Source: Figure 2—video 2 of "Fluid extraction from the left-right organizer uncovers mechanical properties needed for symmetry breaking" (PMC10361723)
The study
The authors use a micropipette to remove the fluid from Kupffer's vesicle (KV), the zebrafish left-right organizer, where motile cilia drive flow. They let the vesicle refill, film the flow, and later score heart and liver position in the same embryos.

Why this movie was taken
It is an example of a manipulated embryo later scored with abnormal organ position; a companion movie shows one with normal position. Fluid was extracted at the 5-somite stage and the KV filmed at the 6-somite stage. Images are processed bright-field, with no fluorescent marker; native particles in the KV serve as a proxy for the fluid. Single panel, anterior to the top, left to the left; the image is a tilted square on black. Coloured numbered lines with small squares appear to be particle tracks (the paper tracked particles with the ImageJ plugin MTrackJ); colours seem only to separate tracks. Played at 25 fps; no clock or scale bar, and the real frame interval of this file is not stated.

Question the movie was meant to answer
How do particles move in different regions of the KV after its fluid was removed and refilled: in which direction, how fast and how regularly?

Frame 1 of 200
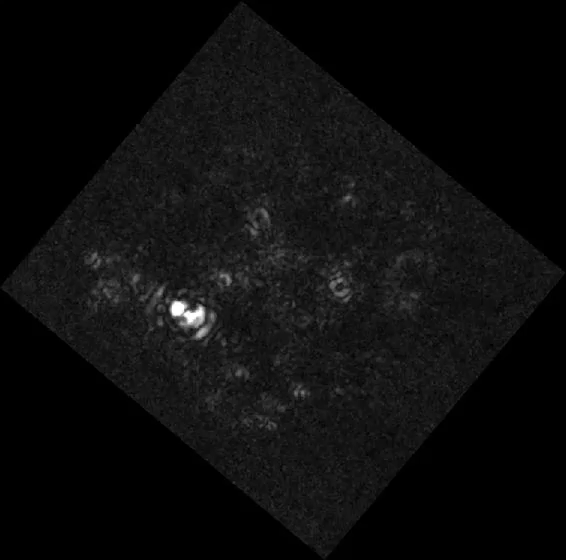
Kupffer's vesicle is a closed, fluid-filled sac lined by epithelial cells, many bearing a single motile cilium. From other work, chloride secretion through CFTR draws water into the lumen. Tilted, rotating cilia, densest in the anterior-dorsal region, drive a flow that runs counterclockwise in dorsal view and is strongest and leftward along the anterior side. Cells on the left respond by lowering *dand5*, which releases Nodal signalling on that side and later places the heart and liver. Whether cells sense the force of the flow or something it carries is debated.

Here the lumen was emptied at 5 somites and filmed at 6 somites, when this asymmetry is normally being set up. The test is whether the cilia are driving a directed, regionally patterned flow in the replaced fluid.

The lumen again holds fluid with suspended native material: a large, strongly scattering clump, probably aggregated particles or cell debris, lies on the left, with fainter particles scattered across the middle, right and posterior. Their ring-shaped outlines suggest they float at different depths, out of focus. The epithelium and cilia are not resolved, probably because the processing suppresses stationary structures. One frame cannot show whether the fluid is moving, and no tracks are drawn yet.

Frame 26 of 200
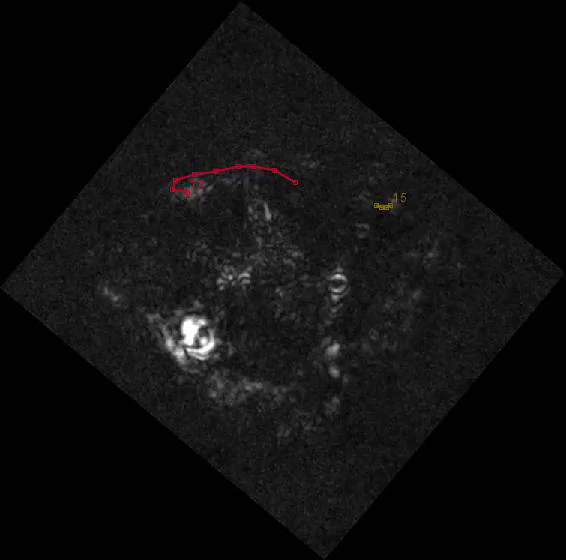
The refilled vesicle already has active flow along its anterior side, the first sign here that its cilia are still beating after the extraction. Particle 13 runs leftward in a shallow arc with long, fairly even steps, the direction expected of the normal anterior flow. At the left end of the arc it turns posteriorly and doubles back toward the midline within a few frames. It may have left the fast stream for a local eddy near a cilium or the wall, or changed depth; one track cannot separate these.

Particle 15, on the anterior right, takes much shorter steps, apparently rightward, so it is probably in a weakly driven pocket of fluid or a layer at a different depth.

The flow is also starting to carry the large clump. It first drifts a little leftward and anteriorly while its scattering breaks up, probably as a second body comes alongside. It then sharpens and heads posteriorly and toward the midline, gathering speed in the last few frames, as a counterclockwise flow on the left predicts. Its changing rings suggest it also tumbles or changes depth. These few paths are not enough to say whether the regional flow pattern is altered.

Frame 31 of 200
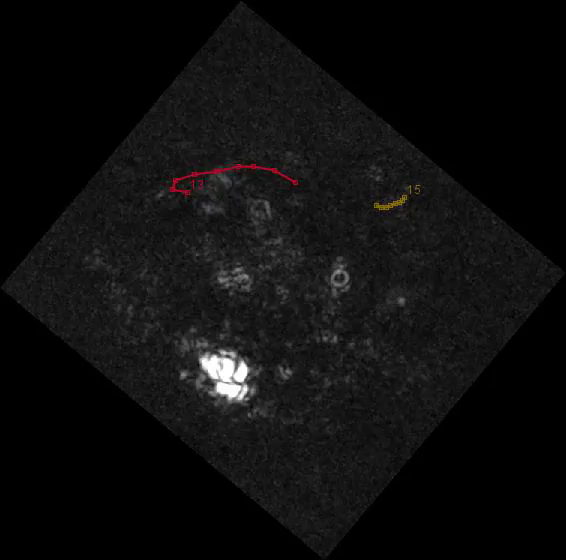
The cilia-driven flow now sweeps the large clump along in fairly steady steps, posteriorly and toward the midline through the posterior-left lumen. With particle 13's leftward anterior run, its path fits a counterclockwise circulation, so part of the normal vortex has probably returned after refilling. The clump's changing ring pattern suggests it tumbles or shifts depth as it travels. Its steps are roughly half those of particle 13, as expected if flow is weaker away from the anterior cilia, although a large body may also lag near the wall.

Particle 15 continues slowly and regularly, curving anteriorly as well as rightward. The anterior component fits the vortex on the right side; the rightward drift does not, and may reflect a local eddy or a different depth. Ring-shaped particles nearer the centre flicker but hardly move, so they probably sit near the slow vortex core or touch the epithelium. Particle 13's track gains no points.

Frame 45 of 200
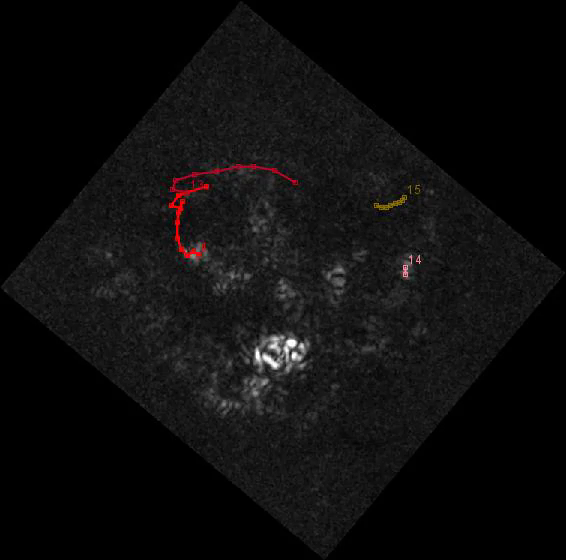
The refilled vesicle now shows a counterclockwise path down the left side and across the posterior lumen, so its cilia have probably rebuilt at least the left part of a vortex of normal direction. Particle 1 starts beside the end of track 13 and may be the same particle. It runs leftward, jitters at the anterior-left corner, then moves posteriorly along the left side in steps about two-thirds as long as those of 13. It then turns toward the midline and slows sharply, well short of the posterior wall. The hesitation at the corner supports a local disturbance there, perhaps from a nearby cilium or a depth change. On the right, particle 14's first two points head anteriorly, as the vortex predicts, but they are too few to show a return flow.

The clump continues rightward across the posterior lumen, with looser material behind it, but slows strongly near the midline while drifting anteriorly. Weaker drive there, drag near the epithelium or entry into the slow core could explain this. Correct direction alone therefore does not account for the later organ defect; weak or irregular regional flow remains possible.

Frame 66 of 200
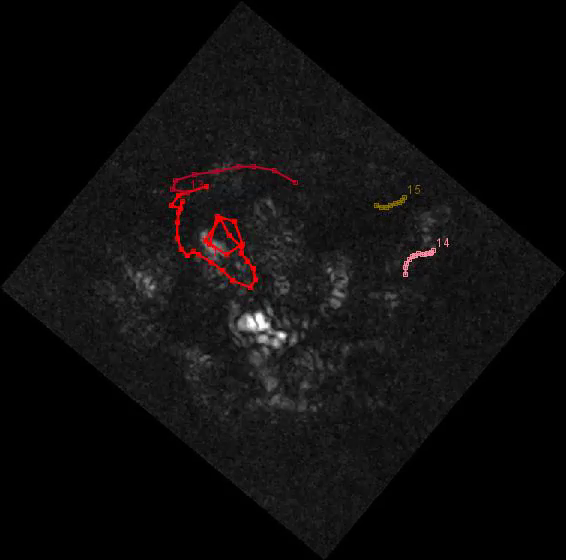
The cilia are driving a fast, tight eddy in the anterior-left lumen, alongside much slower flow elsewhere. Particle 1 runs toward the midline, turns anteriorly well short of the right side, then circles counterclockwise in a small polygonal orbit and starts a second lap. Its orbital steps are longer than those along the left side. A strongly beating cilium or group of cilia could trap it this way, though the cilia themselves are unresolved.

On the right, particle 14 first creeps anteriorly, then curves rightward in short steps before its track ends, much like particle 15, so the right side shows no leftward return yet. The fluid there is probably weakly driven or at a different depth.

The clump drifts slowly anteriorly, then leftward, consistent with turning inside a small counterclockwise circuit. Refilled flow thus looks regionally uneven, with local recirculation, but these few tracks cannot link that to the later organ defect.

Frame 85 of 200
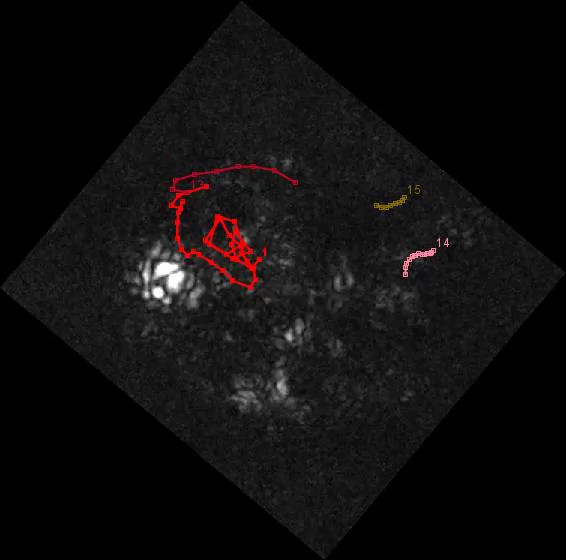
The flow turns the clump back within the left half of the vesicle instead of carrying it around the whole lumen. The clump, which had slowed near the midline, heads back leftward, then anteriorly and leftward, and speeds up as it nears the left side, returning toward where it began. It has gone no farther right than about the midline, while ring-shaped particles just right of the midline barely move. The cilia probably drive the left-hand fluid more strongly, although wall shape or the clump's depth could also confine its path. Its break-up and renewed strong scattering again suggest tumbling or a depth change.

Particle 1 nearly completes a second fast counterclockwise lap, then cuts inside its earlier orbit. It next leaves posteriorly and toward the midline, and its track stops within a few frames. The eddy thus held the particle for only about two laps. Either the eddy is unsteady or the particle left its plane, which weakens my idea of a steady trap by a strong cilium. Tracks 13, 14 and 15 add nothing clear.

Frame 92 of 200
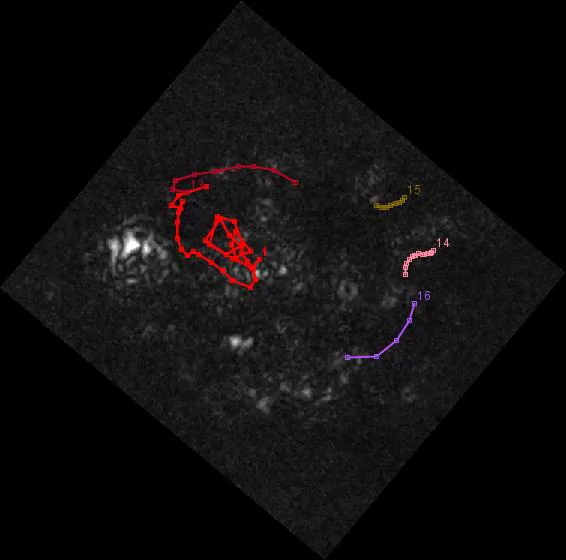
The cilia are driving fast fluid on the posterior right as well. Particle 16 first runs rightward, then curves anteriorly up the right side, the direction a counterclockwise vortex predicts. Its steps match or exceed particle 13's at first and shorten as it turns. This corrects my reading that the right side is weakly driven: the slow tracks 14 and 15 probably sample different depths, local pockets or moments. Ring-shaped particles inside its curve barely move, as expected near a slow core.

On the left, the clump keeps going anteriorly and leftward, several times slower than 16. It passes the point where it began and runs opposite to particle 1's earlier posterior descent nearby, so it has not yet closed a circuit. It may ride a return flow at another depth, or the flow may have changed over time. A smaller patch in the posterior middle also appears to drift leftward, though it flickers. Flow thus looks layered or unsteady rather than absent on one side.

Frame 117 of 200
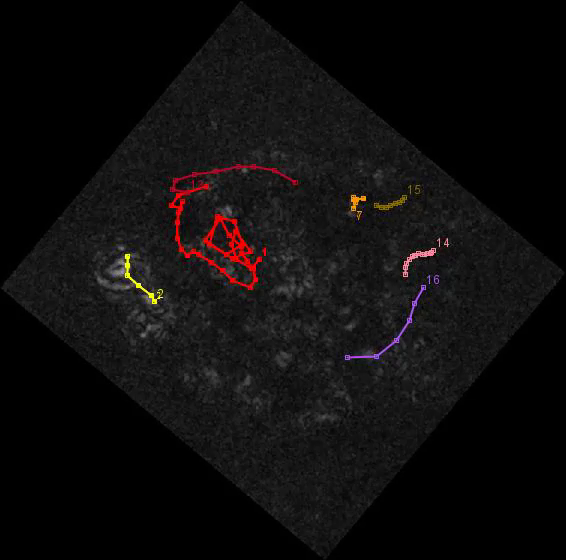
The left-hand flow turns the clump again. It stops moving anteriorly, swings leftward and then posteriorly, fades, and reappears as a smaller, sharper scatterer that nearly stalls near the left wall, drifting only slightly toward the midline. That turn is counterclockwise, so a closed left-hand circuit is now more plausible, though slow at its left end. The clump's changing scattering probably means that it tumbles or shifts depth at the turn. The posterior patch also travels leftward before breaking up, and loose material then lies just posterior to the clump; if they are the same, two bodies took this inner leftward route.

Particle 2 starts beside the clump, moves posteriorly and then turns toward the midline in steps shorter than those of 13 and 16, as a counterclockwise vortex predicts.

On the anterior right, particle 7 only makes short, reversing steps, with little net progress. Particle 16 gains one more anterior point and stops. Slow, irregular fluid near 7 and 15 suggests weak ciliary drive there, where the anterior stream should be strong, although depth or contact with the wall could also hold particles back.

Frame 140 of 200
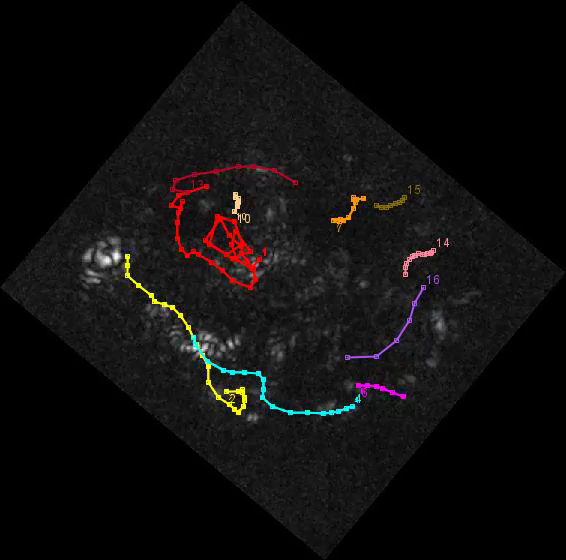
The cilia are driving fluid across the posterior lumen, but this stream divides and meets an opposing movement. Particles 2 and 4 share a stretch of the posterior-left path, in the counterclockwise direction, then part. Particle 2 continues posteriorly, slows, and curls anteriorly and leftward in a tight counterclockwise loop. Particle 4 steps posteriorly near the midline, then crosses to the right, shortening its steps as it goes. A newly tracked particle there travels leftward, against the vortex, toward particle 4's path. Opposing local ciliary drive or a return flow at another depth could explain this, as could a change in flow over time.

On the anterior right, particle 7 now moves slowly leftward and posteriorly before its track ends, so it was not simply stuck. Particle 10, inside the anterior-left arc, only creeps posteriorly.

The clump's scattering fades and sharpens again on the left without following particle 2, so its proposed circuit remains unproven. The circulation has a counterclockwise bias but is irregular.

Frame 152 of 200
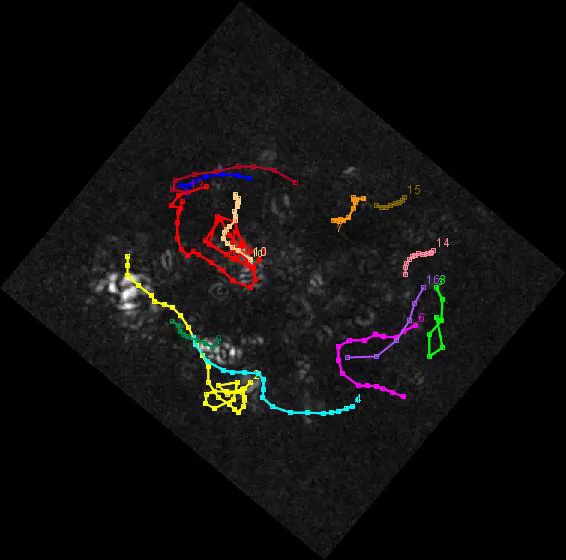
The cilia maintain a counterclockwise stream along parts of the wall, but small eddies keep diverting particles from it. On the anterior left, the newly tracked particle 5 follows 13's leftward arc in shorter steps, so this stream persists. On the left, particle 9 creeps posteriorly and toward the midline, and the clump now shifts the same way along the start of track 2, reviving the circuit I had called unproven.

Particle 2 instead keeps circling counterclockwise in its posterior-left pocket. Particle 10 speeds up and crosses particle 1's former orbit without circling, so that eddy has probably faded or lies at another depth.

Particle 6's leftward run was no sustained return flow: it turns clockwise, through anterior to rightward, and meets 16's path. Nearby, particle 3 goes posteriorly, makes a small clockwise loop, then heads anteriorly. These opposite-handed turns probably reflect uneven local ciliary drive or wall effects, although depth changes may contribute.

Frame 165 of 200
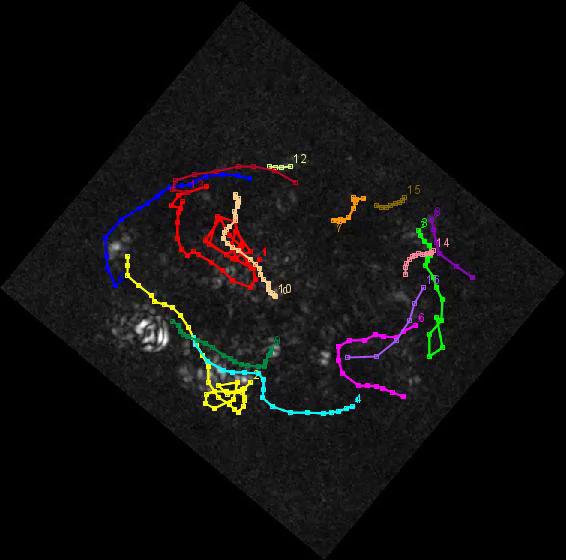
The cilia are now driving a more continuous counterclockwise vortex around the wall, though not everywhere. Particle 5 runs past the anterior-left corner where 13 doubled back, then follows the left wall posteriorly in long steps, outside particle 1's path. On the posterior left, particle 9 heads toward the midline and turns sharply anteriorly. On the right, particle 3 leaves its small clockwise loop and climbs anteriorly; particle 8, new from the far right, joins that direction, slowing as it goes. The small eddies therefore seem to delay or divert particles rather than hold them permanently.

The clump moves posteriorly and toward the midline again, apparently starting a second pass, which strengthens the case for its left-hand circuit.

At the anterior side, however, particle 12 steps slowly rightward, opposite to the stream seen nearby. A return flow at another depth, a local eddy or a brief reversal could explain this. Such irregularity sits where normal flow should be strongest, but its relation to the organ defect remains open.

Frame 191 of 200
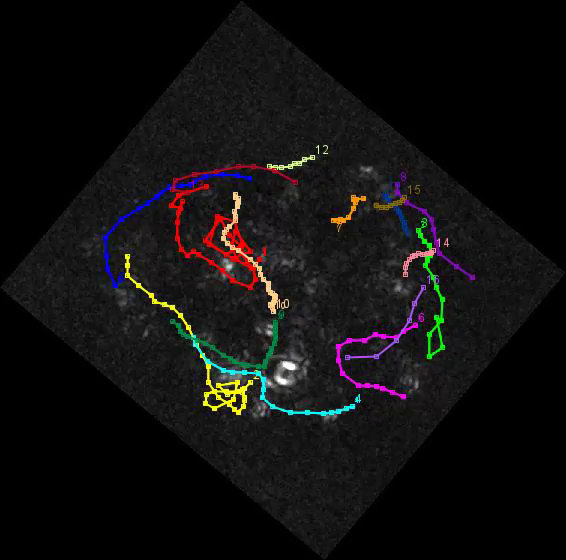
The ciliary flow carries the clump into a second lap of its left-hand circuit, so recirculation there outlasts a single pass. The clump moves posteriorly and toward the midline fairly quickly, then slows and turns anteriorly near the midline, much as in its first pass. It crosses particle 2's posterior-left eddy without looping, perhaps because it is too large to follow so small an eddy, lies at another depth, or the eddy has faded.

Nearer the centre, particle 9 creeps anteriorly and particle 10 creeps posteriorly, then jitters, both ending close together: probably a slow zone between opposing streams.

On the right, particle 8, which had been climbing anteriorly, curves leftward for a few long steps, then points anteriorly again and stops well short of the midline. Particle 11, newly tracked beside it, climbs anteriorly in much shorter steps with only a slight leftward drift. The anterior-right return is thus partial and mostly slow. Particle 12 drifts further rightward and anteriorly before its track stops, so continuous leftward flow across the anterior midline is still not shown.

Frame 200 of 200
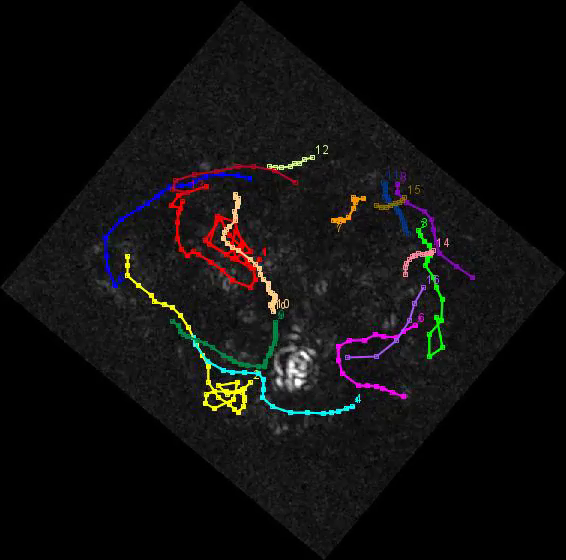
The posterior stream still flows past the clump while the clump itself nearly stalls, so drive across the posterior lumen remains uneven to the end. The clump creeps rightward and slightly anteriorly near the midline, then almost stops where it slowed on its first pass. Its scattering spreads into a wider set of rings, probably because it shifts depth or tumbles. The second lap is therefore unfinished, and its left-hand path rests on one full circuit and part of another. A fainter scatterer posterior to it slides posteriorly and rightward faster, the counterclockwise direction, just outside particle 4's path.

On the anterior right, particle 11 inches anteriorly without turning leftward, so the return there stays incomplete.

Overall, after refilling, the cilia drive a counterclockwise-biased flow with fast stretches along the wall, a slow centre, local eddies and irregular anterior-right motion. That could weaken the left-right signal, but this movie alone cannot tie it to the organ defect.

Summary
Motile cilia stir the closed, fluid-filled Kupffer's vesicle; from other work, stronger leftward flow anteriorly biases *dand5* and Nodal signalling. Here, one somite stage after its fluid was extracted, the vesicle holds fluid again and its cilia are driving it; the cilia themselves are unresolved. By frame 26 a particle has run leftward along the anterior side and a large clump has begun moving posteriorly on the left. By frame 45 particle 1 descends the left side and the clump crosses posteriorly, both counterclockwise. Particle 1 then makes about two laps of a tight anterior-left orbit before leaving it (frames 57–76). The clump turns back at the midline, returns to the left by frame 92, turns posteriorly at about frame 100, nearly stalls near the left wall until about 145, and stalls again on an unfinished second lap at 200. Fast flow appears on the posterior right at frame 92, while particle 2 loops posterior-left around frames 140–152. From frame 152 to 168, longer wall runs on the left and right suggest a more continuous vortex, though rightward drift persists at the anterior midline.

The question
The movie answers this partly. Particle direction is mostly counterclockwise: leftward at the anterior left (frames 26, 152), posteriorly on the left (45, 165), rightward across the posterior (140) and anteriorly on the right (92, 165). Speed varies widely. Per frame, particle 13 covers about 5% of the lumen width on the anterior side and particle 16 up to about 8% on the posterior right. The clump covers 3–4% when moving fast, and particles 14 and 15 on the right only about 1%. Regularity is poor: particles loop (66, 152) or oppose the vortex (140, 165).

In the companion movie of a manipulated embryo with normal organ position, net image motion is counterclockwise all around the lumen, and single tracks sweep smoothly from the posterior up the right side and leftward across the anterior. Here net motion is clearly counterclockwise mainly across the posterior and posterior right, weaker on the left and not detectable along the anterior side, although anterior particles are few. Real speeds remain unknown without scale or frame interval, depth is unresolved, and one embryo of each outcome cannot link flow to organ position.

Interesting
1. The clump recirculates within the left half for one full circuit and part of another, dwelling at the left wall. Left-hand cilia may drive a separate vortex cell, or its size and depth may confine it. Confidence is moderate for the path, low for the cause. Depth-resolved tracking of small beads alongside native clumps would test this.

2. Small eddies capture particles only temporarily: counterclockwise anterior-left and posterior-left, but clockwise turns on the right (particles 3 and 6). Particle 10 later crosses the anterior-left orbit without circling. Local cilia tilt, beat changes or wall shape could cause this. Confidence is moderate for the eddies, low for the mechanism. High-speed imaging of labelled cilia with simultaneous particle tracking could test it.

3. Particle 12 moves rightward at the anterior midline, near earlier leftward flow, several anterior-right particles creep, and none is seen crossing from the right to the anterior left as in the companion embryo. Weak anterior drive or a return flow at another depth could dilute the leftward signal. In other work, too many immotile anterior cilia removed the anterior flow hotspot and disturbed *dand5* and organ position (PMC5608511). Confidence is low, from few tracks. Repeated volumetric flow maps before and after extraction, followed by *dand5* and organ scoring, would test it.

